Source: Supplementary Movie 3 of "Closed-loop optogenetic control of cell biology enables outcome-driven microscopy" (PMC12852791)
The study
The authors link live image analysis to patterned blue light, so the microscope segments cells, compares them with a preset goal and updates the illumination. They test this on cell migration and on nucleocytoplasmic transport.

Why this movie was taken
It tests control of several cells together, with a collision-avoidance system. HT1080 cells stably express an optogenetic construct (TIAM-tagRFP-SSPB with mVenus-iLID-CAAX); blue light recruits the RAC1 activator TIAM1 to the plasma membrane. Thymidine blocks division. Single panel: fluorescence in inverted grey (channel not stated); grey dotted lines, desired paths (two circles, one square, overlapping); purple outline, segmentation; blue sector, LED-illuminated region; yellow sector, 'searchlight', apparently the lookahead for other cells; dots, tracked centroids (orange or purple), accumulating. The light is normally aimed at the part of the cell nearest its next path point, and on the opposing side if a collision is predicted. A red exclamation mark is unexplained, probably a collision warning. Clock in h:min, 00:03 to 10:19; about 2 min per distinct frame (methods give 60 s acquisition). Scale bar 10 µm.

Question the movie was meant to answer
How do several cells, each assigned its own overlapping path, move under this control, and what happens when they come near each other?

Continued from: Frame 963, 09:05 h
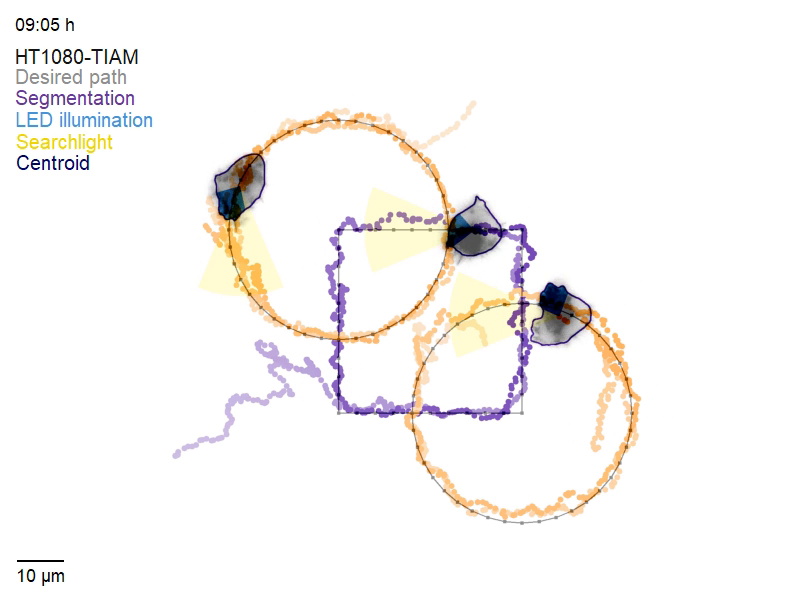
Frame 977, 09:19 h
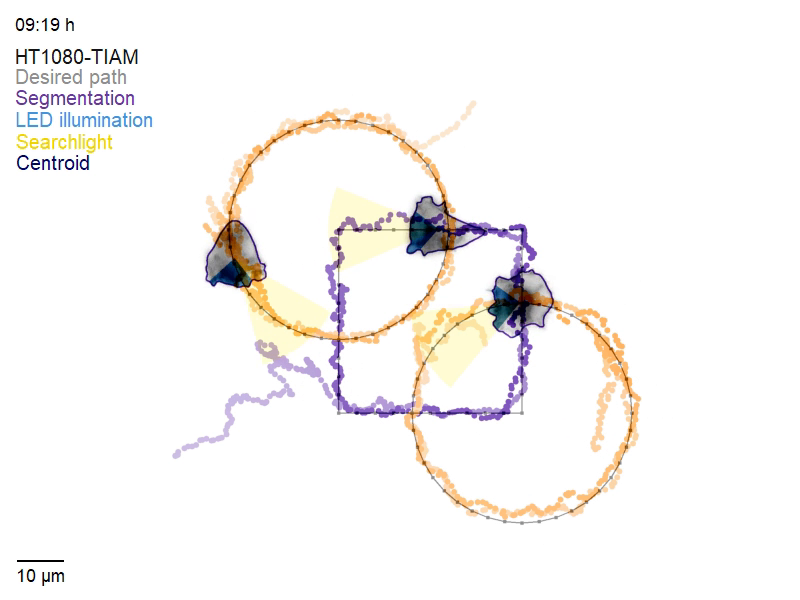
All three cells move forward without avoidance, and the square-path cell shows how protrusion and rear retraction take turns. Its lit edge bulges forward by 09:11 and broadens by 09:15, while its rear is drawn into a long thin tail. That tail then shortens from 09:17 to 09:19. RAC1-driven protrusion probably outpaces adhesion release at the rear, so the centroid gains only about 8 µm.

The upper cell first stretches between its lit front and an unlit outward lobe. The lobe is gone by 09:11, and the cell takes on a fan shape with a narrow rear, advancing about 15 µm, near 1.1 µm/min.

The lower-circle cell has pulled in the inner lobe left uncertain at 09:05, and a lit protrusion leads it about 9 µm across the square's side. By 09:17–09:19 it spreads ragged protrusions on lit and unlit edges alike, so endogenous RAC activity probably still contributes. It passes several micrometres from the square-path cell's tail, but neither searchlight contains a neighbour and no contact is visible.

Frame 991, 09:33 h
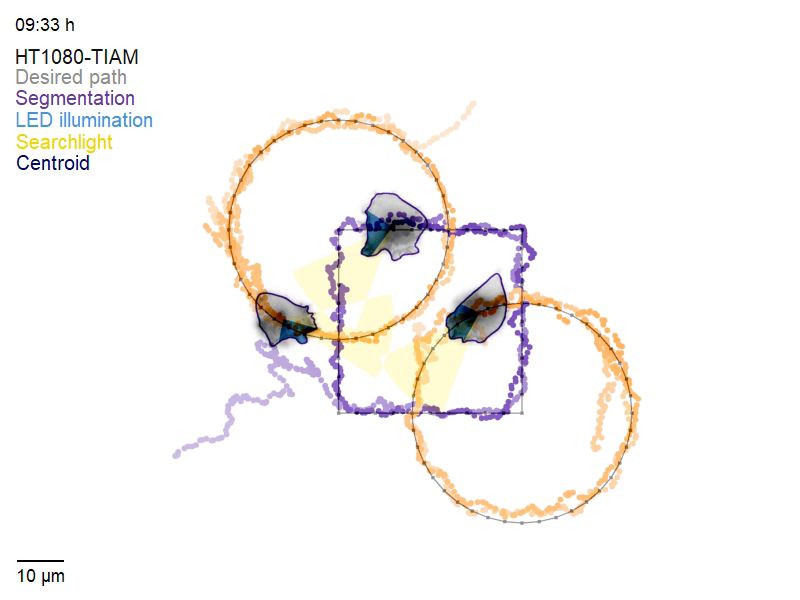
All three cells keep crawling unopposed, and the lower-circle cell shows competing protrusions resolving into a single axis. Its ragged unlit edges draw in after 09:23, and by 09:33 it is a teardrop with a broad lit front and a pointed rear. This fits RAC1 activity at one edge winning out while rear contraction catches up; a faint thread at the tip by 09:31 is probably a retraction fibre. It advances about 9 µm along its circle.

The square-path cell withdraws its long tail into a short point by 09:23, but unlit protrusions on its outer side pull it slightly off the path. From 09:27 the light works on the inner flank, and by 09:33 the cell has spread inward there, partly correcting the drift and gaining about 8 µm.

The upper cell is fastest, covering about 17 µm (near 1.2 µm/min) as its light follows the curve. Searchlights converge and overlap by 09:33, but the cells remain well apart, without warning or reversal.

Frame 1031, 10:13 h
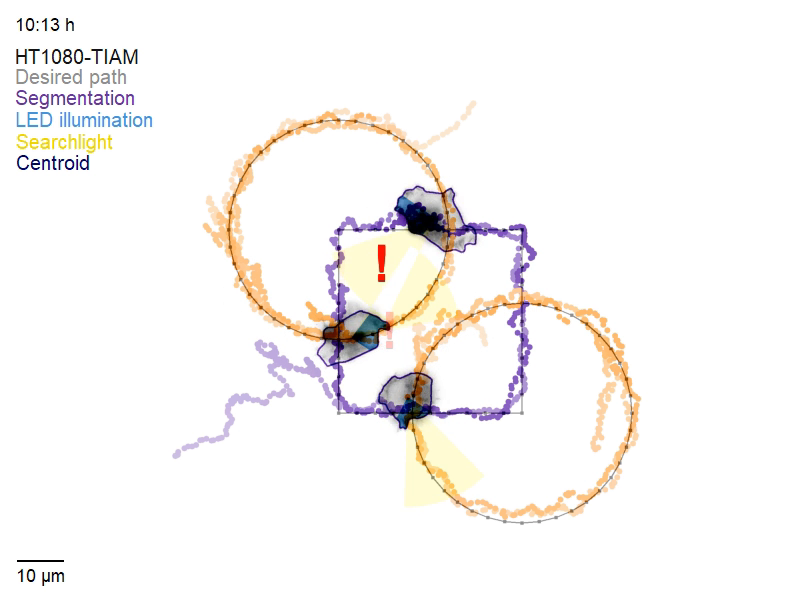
The converging cells yield in a chain: the square-path cell hovers as the upper cell comes up to the crossing, while the upper cell retreats as the lower-circle cell passes ahead. The square-path cell is rear-lit first, at 09:35–09:37 under a new warning; its light then swings between path-facing and rear sides every few minutes, facing the path at 09:47, 09:55–10:01 and 10:09–10:13, and the rear at 09:43–09:45, 09:51–09:53 and 10:03–10:07. It spreads a pale, ragged lamella rearward and drifts back about 8 µm. Alternating RAC1 activation probably keeps two fronts competing, so neither dominates.

The upper cell reaches the square's side by 09:41, then is rear-lit from 09:43 to 10:01 except for one view at 09:51. Its centroid backs off about 6 µm, inside its circle, in the first eight minutes or so and then stalls, while the lit end stretches out and the old front lingers. Front-lit from 10:03, it leaves a dense knob on a narrow stalk where the lit end had been, absorbed by 10:13 as the cell advances about 9 µm. Probably the abandoned lamellipodium collapses faster than its adhesions release.

The unobstructed lower-circle cell advances about 24 µm, near 0.6 µm/min, to the square's lower side. No contact is visible.

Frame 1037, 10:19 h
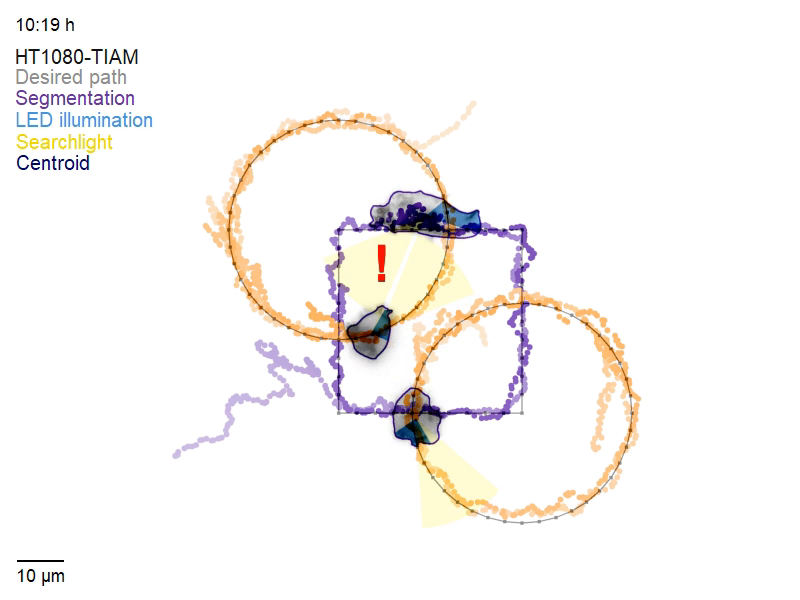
The square-path cell begins to give way again, while the upper cell prepares to take the crossing. Under the persistent warning, the square-path cell is still path-lit at 10:15 and by 10:17 has spread a pale lobe that way. Its light has then flipped to the rear, continuing the alternation, and by 10:19 that end is drawn into a lit arm while the lobe shrinks. The cell now spans about 24 µm with little net centroid movement, probably because a new RAC1-driven front is pulling against older adhesions.

The upper cell, front-lit throughout, pulls in its rear, rounds up, then extends a point along its circle beside the light, gaining about 3 µm. The unobstructed lower-circle cell advances about 4 µm, and a pale unlit side lobe at 10:17 has partly withdrawn by 10:19.

The movie ends with this encounter unresolved but without contact between these two cells: light biases each cell's direction, yet endogenous polarity and slow rear release still set how quickly it turns.

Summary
HT1080 cells crawl toward the edge where light recruits TIAM1. By the study's design, this activates RAC1, which in other work drives a branched-actin lamellipodium. A controller keeps moving that edge, renewing each cell's front while its rear retracts. The upper cell joins its circle within the first 15 min, nearly completes a lap by 03:57, finishes its second around 08:17 and is about two-thirds through a third at the end. The square-path cell joins its path around 02:13, finishes a lap by 07:17 and is on its second. The lower-circle cell settles on its circle by about 01:13, after an early detour, and makes two circuits by about 10:07. Unobstructed forward movement is typically 0.4–1.2 µm/min.

When a neighbour lies ahead, light moves to the rear. The cell then stalls, hovers or builds a new front and backs away (03:57, 05:59, 08:27), resuming once the route clears. Unlit lobes and late-releasing tails recur, so endogenous polarity and probably adhesion turnover limit how faithfully cells obey. RAC1, actin and adhesions are not measured.

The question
The movie answers this clearly for steering and partly for collision avoidance. Once on their paths, the cells' centroids stay within about 1 µm of them half the time and within about 3 µm nine times in ten. On approach, usually one cell yields while its unobstructed neighbour passes. This is seen at 03:43–03:57, 05:39–05:59 and 06:05–06:11, and chains of waiting cells form around 01:55–01:59, 06:11–07:17 and 09:35–10:07. Avoidance is imperfect: outlines meet at 08:11–08:13 and a likely tether follows, and the 10:19 encounter is unresolved. With three cells and no unsteered control, the movie cannot show how many collisions were prevented.

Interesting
Short rear pulses do not reverse a cell: on the two circles, none of about a dozen lasting up to 4 min produced a retreat (for example 02:25, 04:05, 08:55). Of ten lasting 8 min or more, six did (up to 20 µm at 05:39–05:59) and four did not, including 04:17–04:27 and 06:21–06:35. Established polarity may have to be outlasted, but duration alone does not decide it. I am fairly sure of the pattern and unsure of the cause, because a cell's prior front and adhesions differ each time. Graded pulse durations with a RAC1 biosensor would test this.

Abandoned fronts leave dense knobs (08:23–08:33, 10:05–10:09). The first formed where two outlines had met; the neighbour's corner was drawn toward it, then it sprang back about 7 µm in two minutes, leaving a faint thread. I am fairly sure that it was under tension and moderately sure that it joined the two cells. Paxillin and membrane imaging could distinguish adhesion from tethering.

All three cells shrink in the first ten minutes, the upper from about 300 to 130 µm², and then keep median footprints of about 130–190 µm² for ten hours. So the compaction comes with the start of control and not from prolonged stimulation. The paper's single-cell movie shows no such drop at onset, so light alone may not explain it; rear retraction outrunning protrusion, stress or missed thin edges remain possible. Only the upper cell then speeds up late, from about 0.8 to 1.0–1.2 µm/min. Unlit and construct-free illuminated controls would help.

